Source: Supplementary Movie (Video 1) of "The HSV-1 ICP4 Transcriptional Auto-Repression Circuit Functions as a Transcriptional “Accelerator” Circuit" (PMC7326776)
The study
The authors infect cultured human ARPE-19 cells with herpes simplex virus-1 and follow ICP4, an immediate early viral protein that regulates transcription of downstream viral genes, in individual living cells. They compare cells with and without HMBA, a chemical activator of immediate early promoters.

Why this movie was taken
It is the representative example of the single-cell imaging. Confluent ARPE-19 cells held in G0 were infected synchronously on ice for 30 min with strain 17syn+ encoding an ICP4-YFP fusion, at MOI 1.0. The single greyscale panel shows YFP fluorescence, reporting ICP4-YFP. Spinning disk confocal, 20× oil objective, 37°C. Imaging began when YFP was first detected; by the methods, one frame every 10 min. The movie covers 16 h; some frames in the file are repeats. No clock or scale bar is visible in the first and last frames. Whether these cells received HMBA or DMSO is not stated.

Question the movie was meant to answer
How does the ICP4-YFP signal in individual cells change over time after infection?

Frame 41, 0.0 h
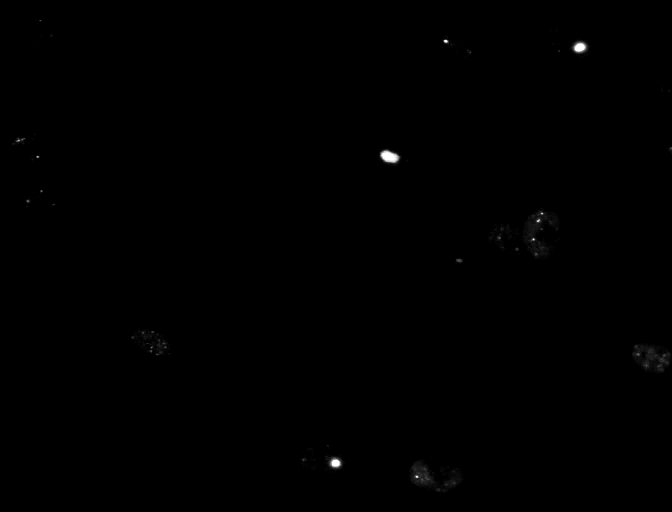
The system is a confluent monolayer of human retinal pigment epithelial cells, resting in G0, in the early hours of synchronous HSV-1 infection. From other work, incoming capsids dock at nuclear pores and release viral DNA. The virion protein VP16, with host Oct-1 and HCF-1, then switches on the immediate early genes. One product, ICP4, returns to the nucleus, binds viral genomes, drives early and late genes and represses its own promoter. ICP4-YFP therefore reports both whether a genome has become active and where the protein gathers. The experiment asks when each cell starts, how fast ICP4 builds up and whether it keeps rising.

About a dozen cells now hold detectable ICP4, most of it faint, so expression is early and already uneven. At MOI 1, about a third of cells should receive no infectious virus, and others may hold silent genomes; both stay dark here. Three cells are further on, each with an intense compact body. In the frames recorded before this one, each was a nucleus whose faint puncta and diffuse pool grew from a nearly dark field; then a focus at the nuclear edge (two that joined, in the central cell) swelled while the pool and other puncta faded. Probably a genome began replicating there and drew in free ICP4, so these bodies are likely young replication compartments. Other oval nuclei still carry weak diffuse signal with fine puncta, probably ICP4 on viral genomes, and one surrounds a dark core that may be a nucleolus.

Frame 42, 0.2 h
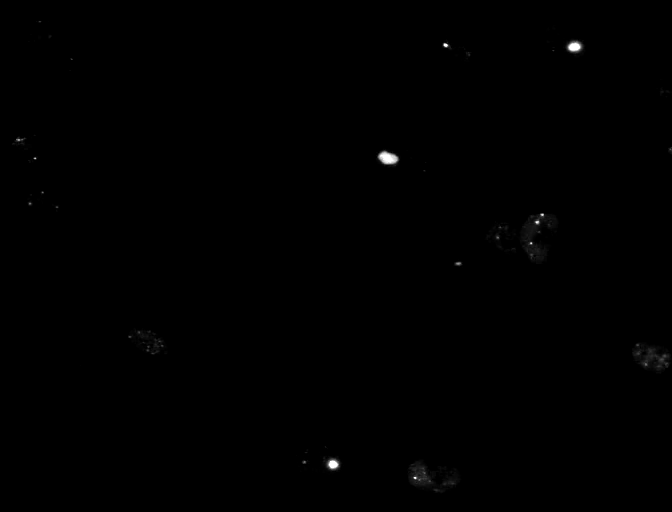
Over these ten minutes infection advances little that can be seen: the same nuclei hold ICP4-YFP, no new cell has clearly switched on, and the overall level rises by less than a tenth. A single frame interval is short compared with transcription, translation, YFP maturation and nuclear import, so a slow rise is all that can be expected here.

What the interval adds is persistence. In the large nucleus with the dark core, the three brightest ICP4 foci keep nearly the same arrangement against a weak diffuse pool, one of them close to the nuclear edge. Such stability suggests ICP4 held at fixed sites rather than drifting aggregates, and fits the idea that it gathers on viral genomes; in other work, early ICP4 foci mark incoming genomes, often near the nuclear edge (PMC3280513). Without a DNA label this remains probable. Its neighbour stays much fainter, with less stable puncta.

The three compact bodies each widen by about a tenth in this one interval. That steady growth fits young replication compartments still taking in ICP4.

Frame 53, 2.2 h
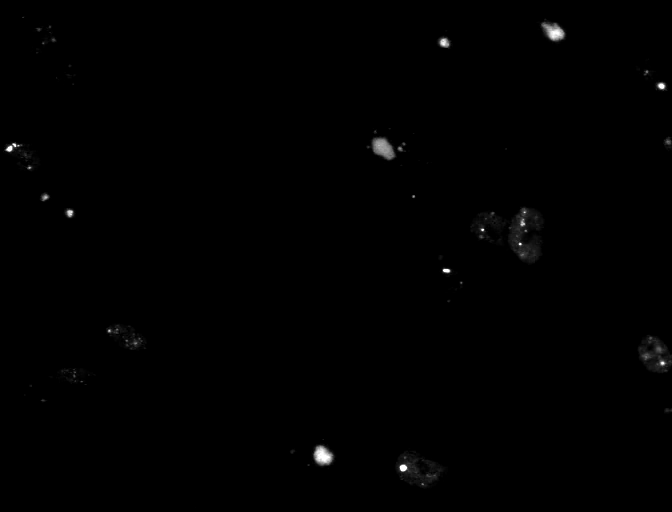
Infection is moving from scattered ICP4 foci toward what are probably viral replication compartments. The compact bright bodies expand steadily and some become lobed, as expected of growing compartments inside otherwise dark nuclei. In other work, each compartment usually starts from a single incoming genome, and replicating viral DNA recruits ICP4 into it (PMC6546242). The most central body widens by more than half while its summed signal hardly changes, so ICP4 is spreading through a growing volume with little further accumulation there. The body to the left of the lowest nucleus instead more than doubles its summed signal, so ICP4 supply already differs between cells.

Other cells seem to be entering the same path. In the lowest nucleus, one focus swells markedly after about 1.5 h while its other puncta stay small; paired spots near the left edge also enlarge. Probably one genome, or a local cluster, starts replicating first and captures ICP4. The large nucleus with the dark core gains diffuse signal but keeps small foci, so it lags. A faint speckled nucleus becomes detectable from about 1.1 h, showing that onset is asynchronous despite synchronised entry.

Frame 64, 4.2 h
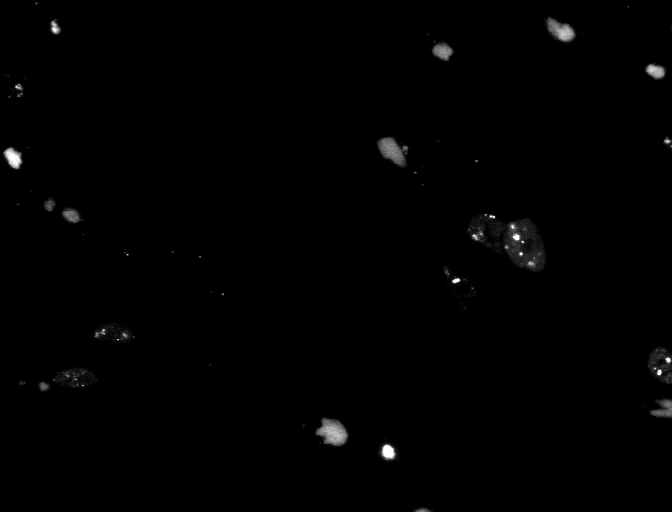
Infected nuclei are now visibly converting from dispersed ICP4 to probable replication compartments, and the lowest nucleus shows the switch directly. Its focus grows while the diffuse pool and small puncta fade, almost gone by about 3.3 h, leaving one intense body in a nearly dark nucleus. At the left edge, clustered foci likewise consolidate into one body by 2.9 h, which then enlarges. This strengthens the view that the compact bodies are compartments; probably newly replicated viral DNA offers many binding sites and draws in the free ICP4.

Older compartments keep expanding but dim, as in the left-hand pair and the lobed body at the bottom, consistent with volume outpacing local ICP4 supply; self-repression of the ICP4 promoter could contribute, as could bleaching.

Progress remains uneven. The large nucleus with the dark core gains brighter foci yet keeps its diffuse pool, and the elongated focus just below it barely grows, so ICP4 accumulation alone does not ensure rapid compartment growth.

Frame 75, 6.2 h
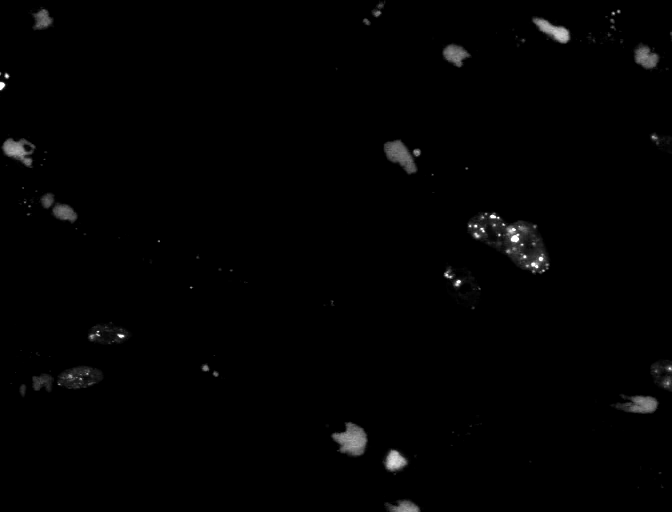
Infection now follows two courses: mature compartments keep expanding, while new ICP4 foci appear elsewhere. The lowest nucleus's compact body enlarges, loses brightness and becomes angular, and the bright body at the left edge spreads lobes that partly enclose a dark gap by 5.8 h, probably growing around a nucleolus or dense chromatin.

The large nucleus with the dark core and its neighbour instead multiply their foci, many near the nuclear edge, without merging them into one domain. The cell just below brightens a second cluster between 5.8 and 6.2 h. More genomes may be recruiting ICP4 there, or existing ones may be passing the detection threshold.

Previously dark areas also gain puncta: a pair from about 4.9 h that slowly grows, then groups beside the left-hand pair and near the upper-right compartments from 5.1 to 5.5 h. In other work, ICP4 foci gather at the nuclear edge facing an infected neighbour, so early cell-to-cell spread is possible, but delayed activation of the original inoculum fits too.

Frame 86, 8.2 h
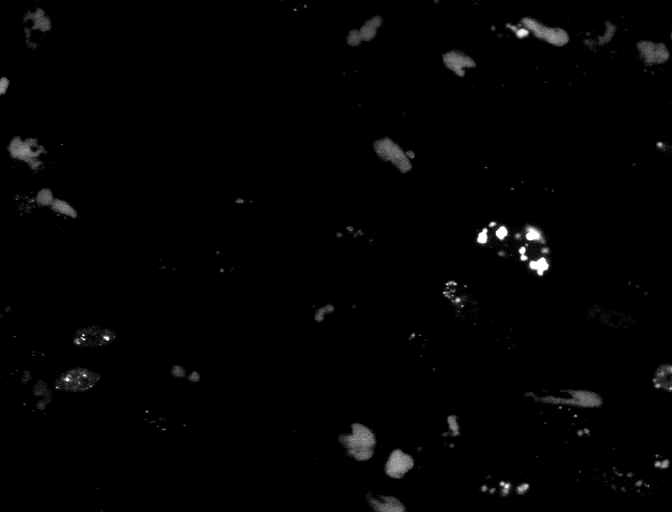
Infection is now spreading through compartment formation in both old and new cells. The large nucleus with the dark core and its neighbour, which had kept many separate foci, finally convert: their diffuse ICP4 falls from about 6.5 h and has nearly gone by 7.6 h as foci swell and merge into several intense bodies around the dark centre. Several genomes probably began replicating in parallel and drew in the large pool of free ICP4.

Most newly lit cells reach this stage faster and show little diffuse signal. To the right of the lowest compartments, puncta seen at 6.5 h fuse into one elongated body by 8.2 h; other clusters below and near the upper-right compartments follow. Their frequent closeness to infected cells favours local spread, but late activation remains possible. One new nucleus toward the right edge does the opposite: from about 7.3 h it fills with faint, even ICP4 around two dark holes, probably nucleoli, with hardly any foci, so ICP4 there is made before it visibly gathers.

The cell just below the bright pair keeps a cluster of small foci, and the two speckled left-hand nuclei keep their diffuse pools, so foci alone do not guarantee progression. Mature compartments mostly expand or change shape while staying dim.

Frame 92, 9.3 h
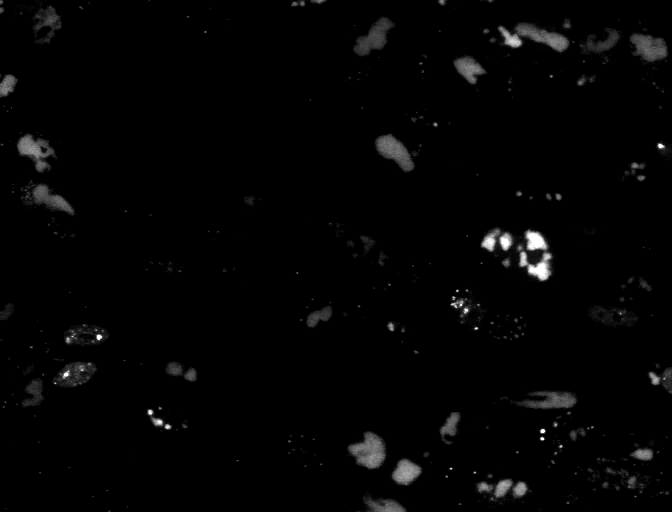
Infection keeps recruiting cells while compartments already formed consolidate. Beside the speckled cell below the bright pair, a nucleus barely detectable at 8.2 h gains many small ICP4 foci that outline an oval by 9.3 h, with little diffuse signal. So many foci appearing late, next to an infected cell, suggest a large local dose of progeny genomes. Local spread therefore looks more likely, though HSV-1 stocks carry many particles per infectious unit, so late activation of the inoculum is not excluded.

Other new foci appear above the bright pair and near the right edge. Below the speckled left-hand nuclei, faint puncta become several bright foci within about an hour, while those two nuclei still keep their diffuse pools.

In the bright pair, ICP4 bodies broaden and join around the dark core, probably as neighbouring replication compartments merge. The bottom row likewise coalesces into three larger, dimmer bodies. Most mature compartments change little, suggesting growth is slowing.

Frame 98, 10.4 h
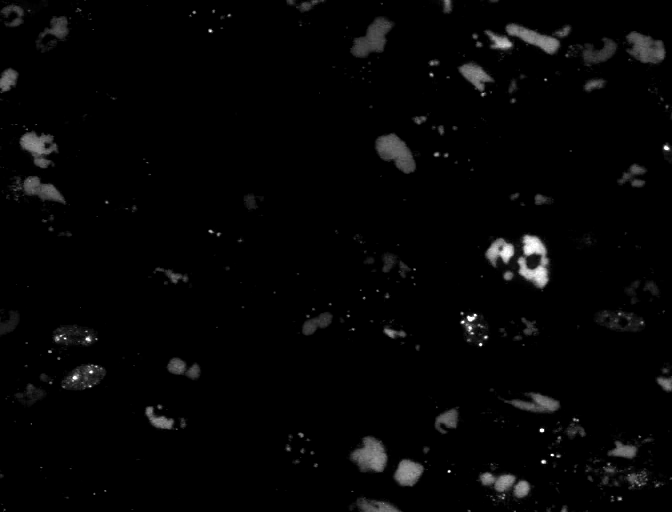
Compartment formation now runs through the late-starting cells, and dim cells can overtake bright ones. The nucleus beside the speckled cell, barely detectable at 8.2 h, turns its oval of small ICP4 foci into a few broader, dim patches by about 9.8 h. Its speckled neighbour holds more ICP4 but keeps mostly discrete foci, and the two left-hand nuclei keep their diffuse pools. ICP4 level therefore does not set the pace; viral replication proteins, genome number or host state probably do.

Other cells repeat the sequence. Foci below the left-hand nuclei fuse into a crescent by 9.8 h, faint puncta above them become an irregular patch, and new foci appear near the top edge. In the bright pair, bodies join further around dark cores, as expected if compartments merge around nucleoli.

Several sharp dots below the elongated compartment change position and number between frames, unlike the stable nuclear foci. They may be extranuclear ICP4, virus-associated particles or debris. Most mature compartments barely grow.

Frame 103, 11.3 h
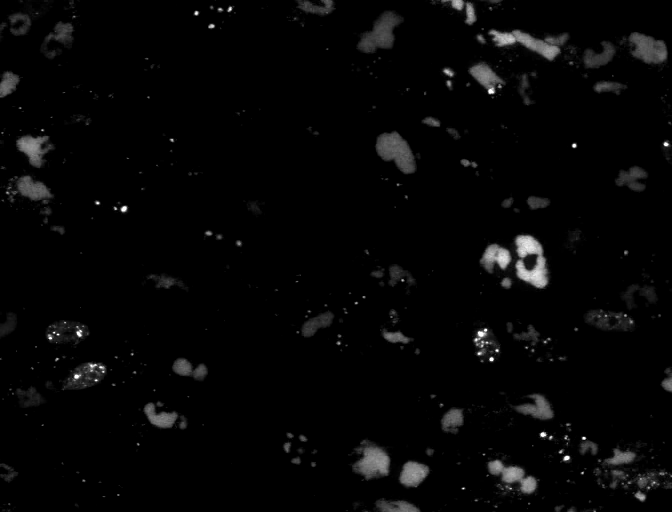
Neighbouring ICP4 domains keep fusing within infected nuclei, as expected when separate replication compartments expand into each other. The two-lobed body left of the speckled cell becomes one, the right-hand cluster joins into a clover shape, and in the ring of foci near the lower edge each focus broadens as it dims.

New ICP4 sites also appear beside cells already infected. From about 10.9 h, puncta gather next to the patchy neighbour of the speckled cell, outside its dim patches and in a compact group of their own. A separate nucleus just becoming active is the likeliest reading, though ICP4 in the patchy cell's cytoplasm would look similar without a nuclear label. The sharp dots below the elongated compartment multiply too, but still change their arrangement between frames, so where they lie stays unclear. That compartment shortens and becomes hooked, perhaps as its cell contracts.

Onset continues: two foci right of the left-hand compartments brighten from about 10.5 h. The speckled cell and two left-hand nuclei still hold discrete foci, so accumulated ICP4 remains insufficient for conversion.

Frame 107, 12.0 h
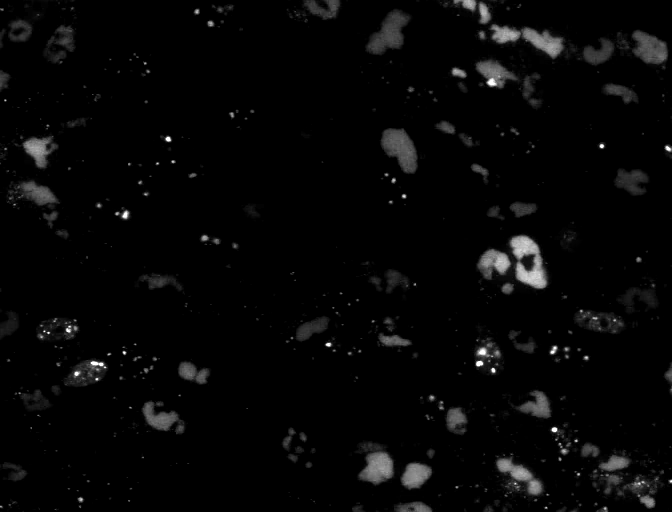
The speckled cell, long stalled despite abundant ICP4, is gathering it into larger sites: by about 11.6 h three or four foci stand out in size and brightness, while smaller ones and a diffuse pool remain between them. All are still separate and sharp at 12.0 h, so this is probably growth and merging of neighbouring foci, a step short of a broad compartment. The two left-hand nuclei keep their speckled pattern.

The puncta beside its patchy neighbour become fewer, larger and brighter and hold a compact group, which strengthens the reading of foci merging in a separate, newly active nucleus. The dots near the lower right still rearrange between frames, so their location stays unclear.

Recruitment continues, with foci brightening beside the lower compartment, below the central one and right of the left-hand speckled nuclei. Many adjoin infected cells, which favours local spread, but groups in previously dark areas suit late activation too. Most mature compartments barely change.

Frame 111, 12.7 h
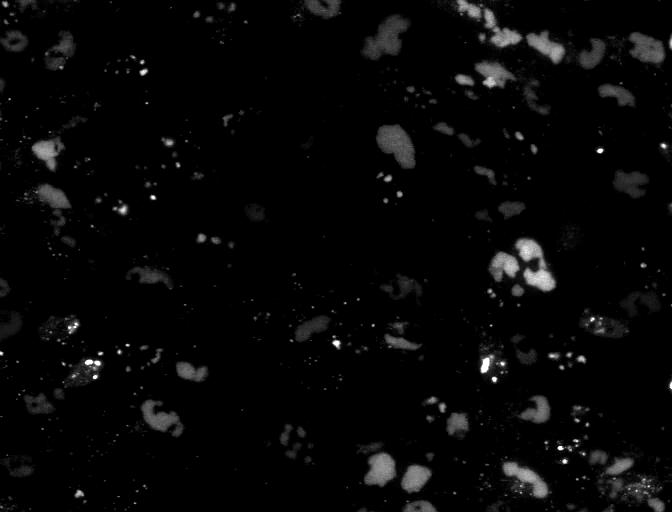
The longest-delayed cells are now starting compartment formation. In the speckled cell below the bright pair, two intense ICP4 foci draw together and fuse into one elongated body at 12.5 h, with about the combined area of the two, while smaller puncta thin out. From about 12.4 h very fine puncta also collect on one side, outside the round outline of its nucleus, where ICP4 may be entering the cytoplasm. The lower of the two left-hand speckled nuclei, stalled for hours, likewise concentrates ICP4 into a few large foci from about 12.4 h as its diffuse pool begins to fade. Replication is probably beginning there, with new viral DNA capturing free ICP4. Its upper neighbour dims without clear fusion.

Small foci appear beneath the left member of the bright pair from 12.4 h and another group forms above the lower-right dots. Both lie beside infected cells, so they again suit local spread, without excluding late activation. Those dots still rearrange every frame, unlike genome-bound foci.

In an older nucleus of the bottom row, lobes merge into a smoother body, while most mature compartments hold steady.

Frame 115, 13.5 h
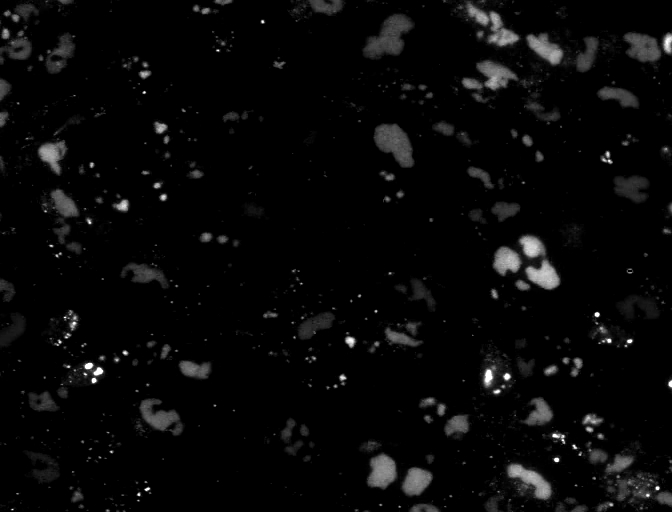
Free ICP4 is being drawn out of the last speckled nuclei into fewer sites, with timing that differs from cell to cell. The speckled nucleus near the right edge changes most: its diffuse pool dims and turns patchy from 12.9 h while the area held by bright foci doubles. The upper left-hand nucleus also loses much of its pool, leaving foci lined up mainly along one rim, while its lower neighbour holds a few large ones. Foci strengthening as the pool falls suggests capture by viral DNA more than bleaching, though protein loss could contribute.

The speckled cell below the bright pair has slowed: its fused body does not grow, weak puncta remain, and the fine haze beside its nucleus persists. The small group above the lower-right dots, by contrast, quickly consolidates into larger foci. New groups brighten below the central elongated compartment and near the top edge, so recruitment continues.

The bright pair shows that merging is not one-way. Its notched left body fills into a rounder domain by 13.1 h, but in the right nucleus the ring that had closed around the dark core opens on one side, leaving two thick lobes joined by a narrowing bridge. Compartments may be rounding up, or the nucleus turning. Most others hold steady.

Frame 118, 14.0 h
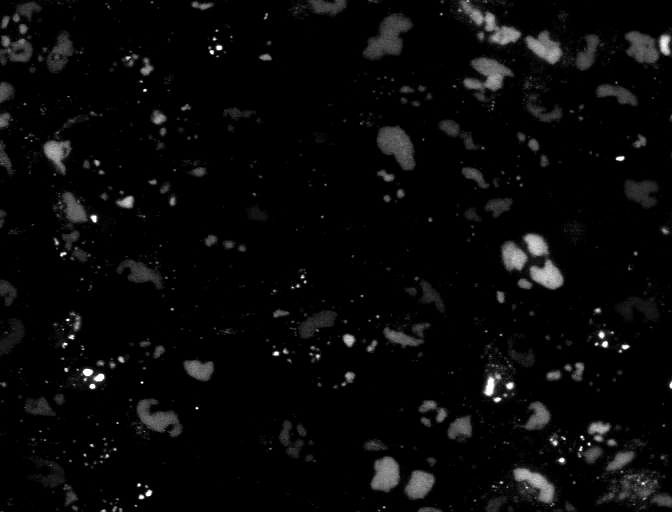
Late-starting nuclei are condensing ICP4 within a single half hour, while mature compartments hold steady. In the speckled nucleus near the right edge, more of the diffuse ICP4 is lost and a few foci enlarge and brighten by 13.8 h, which supports capture by probably replicating genomes over bleaching. Above it, a cluster of three foci gives way to one compact body by 13.8 h.

Recruitment also continues: faint puncta near the top edge, left of centre, become a ring of bright foci with two dominant ones, suggesting that some genomes pull ahead and compete for ICP4. Foci around the dim central compartment brighten too.

The dim patches in the speckled cell's neighbour join into a crescent around a dark area, as when compartments merge around a nucleolus. In the right nucleus of the bright pair the reverse completes, and the former ring is now two separate lobes. The speckled cell resumes growth: its elongated body widens by roughly a third, and the haze of fine puncta outside its nucleus becomes clearly stronger, probably ICP4 reaching the cytoplasm. The lower-right dots still rearrange every frame, so they are probably not tethered to nuclear genomes.

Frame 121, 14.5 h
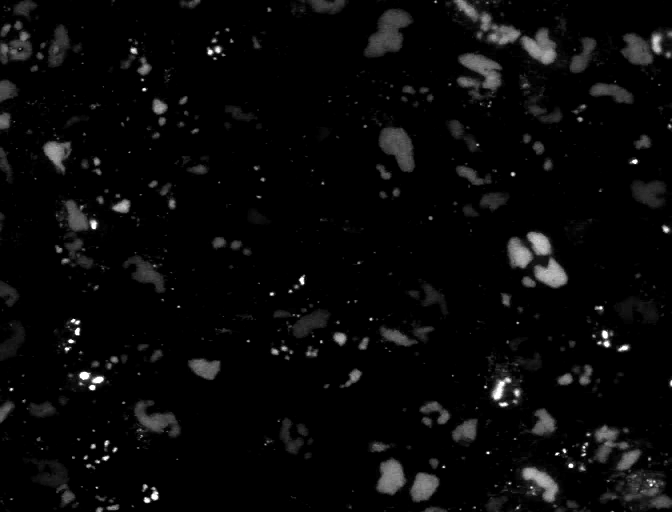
Late-starting nuclei keep gathering ICP4 into larger foci, and the speckled cell keeps growing its compartments. Its elongated body thickens modestly, while smaller foci persist and another becomes distinct at the rim, so by 14.5 h they outline a dark centre, probably a nucleolus or dense host chromatin. Several genomes there may be replicating in parallel. A haze of fine puncta lies to one side of this ring, tapering away beyond the round nuclear outline. That position favours ICP4 in the cytoplasm, and ICP4 is known to be packaged in the virion tegument (PMC3735503), but only a nuclear label would settle it.

Below the two left-hand speckled nuclei, faint puncta brighten into discrete foci by 14.4 h, showing that new sites still become active late. Above the dim central compartment, scattered puncta give way to one dominant focus, again as if one genome or cluster captured most ICP4.

The faint crescent beside the speckled cell keeps its shape around the dark area, looking weaker only at 14.5 h, when brightness dips across the whole field. Most mature compartments hold steady.

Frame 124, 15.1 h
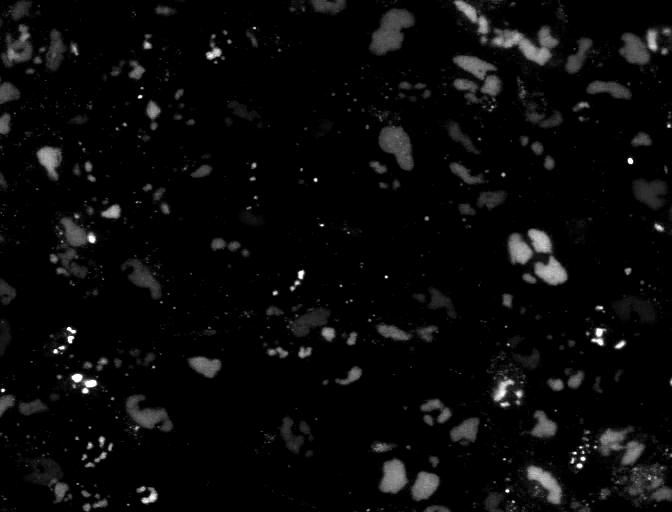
Late starters continue to merge their ICP4 foci. Near the top edge, the ring's two dominant foci fuse into one lobed body by 14.9 h, and the three clustered foci at the lower edge join into a crescent by 15.1 h, probably as neighbouring replication compartments meet. A new focus also becomes bright beside a left-hand compartment from about 14.7 h, so fresh sites still start this late.

The speckled cell is harder to read. From 14.9 h its elongated body and the foci around its dark centre look broader and less sharp, and their brightest area halves while the summed signal falls by under a tenth. ICP4 may be spreading as compartments enlarge, but a small focal shift would do the same. The haze beside it persists, so some ICP4 remains outside these domains. The two left-hand speckled nuclei keep their intense foci with little growth.

Several left-side nuclei shift together while others nearby stay put, so this is local tissue movement rather than stage drift, perhaps infected cells contracting and pulling on neighbours. The lower-right dots regroup into a compact cluster by 15.1 h, still unlike genome-bound foci. Most mature compartments barely change, including the large separate lobes of the bright right-hand nucleus.

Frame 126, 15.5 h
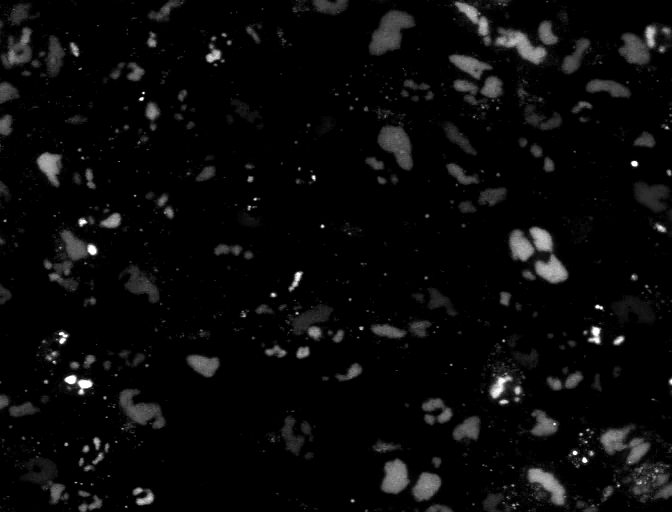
Infected nuclei continue late conversion while the monolayer shifts around them. Near the centre, a short chain of separate ICP4 foci joins into one elongated body by 15.5 h, probably as neighbouring replication compartments meet. Small foci also multiply in a previously dark area above it, so new sites still become detectable at the end of the movie.

The speckled cell's compartments are again bright and sharp around its dark centre, with one enlarged body and slightly more summed signal, so the blurring at 15.1 h was probably mostly a focal shift. The upper left-hand speckled nucleus loses intensity in its lower foci, while its neighbour keeps two large ones.

The small focus beside a left-hand compartment, already bright before 15 h, about doubles its signal between 15.1 and 15.5 h. ICP4 is probably being captured at an existing site as its genome begins to replicate, although nuclei there are moving together and part of the jump may be movement into focus. The lower-right dots scatter again, and most mature compartments hold steady.

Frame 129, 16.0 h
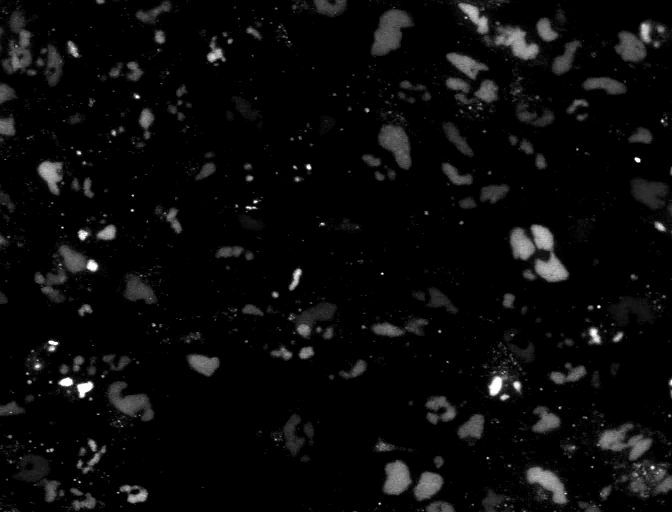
The slowest infected nuclei are still gathering ICP4 into fewer, larger domains as the movie ends. In the speckled cell, the lobed body beside the dark centre becomes by 15.6 h one smooth, intense oval with two smaller bodies nearby, a change that lasts to 16.0 h and so is firm evidence of conversion. Fine puncta outside its nucleus are now at their strongest, probably ICP4 in the cytoplasm. The lower left-hand speckled nucleus draws its foci into two large bodies. Elsewhere a chain of foci and a neighbouring pair each join into one body, and a notched left-hand compartment fills in, as expected of merging replication compartments.

The lower-right dots largely vanish by 16.0 h; such loss fits mobile or out-of-focus material better than genome-bound ICP4. The focus beside the left-hand compartment keeps growing as nuclei there shift together.

Over 16 h, then, cells start at different times, and ICP4 moves from foci or a diffuse pool into compartments that brighten, spread and dim, and then hold a nearly steady total for hours. Cells differ widely in onset and pace, and some late ones still hold separate foci at the end.

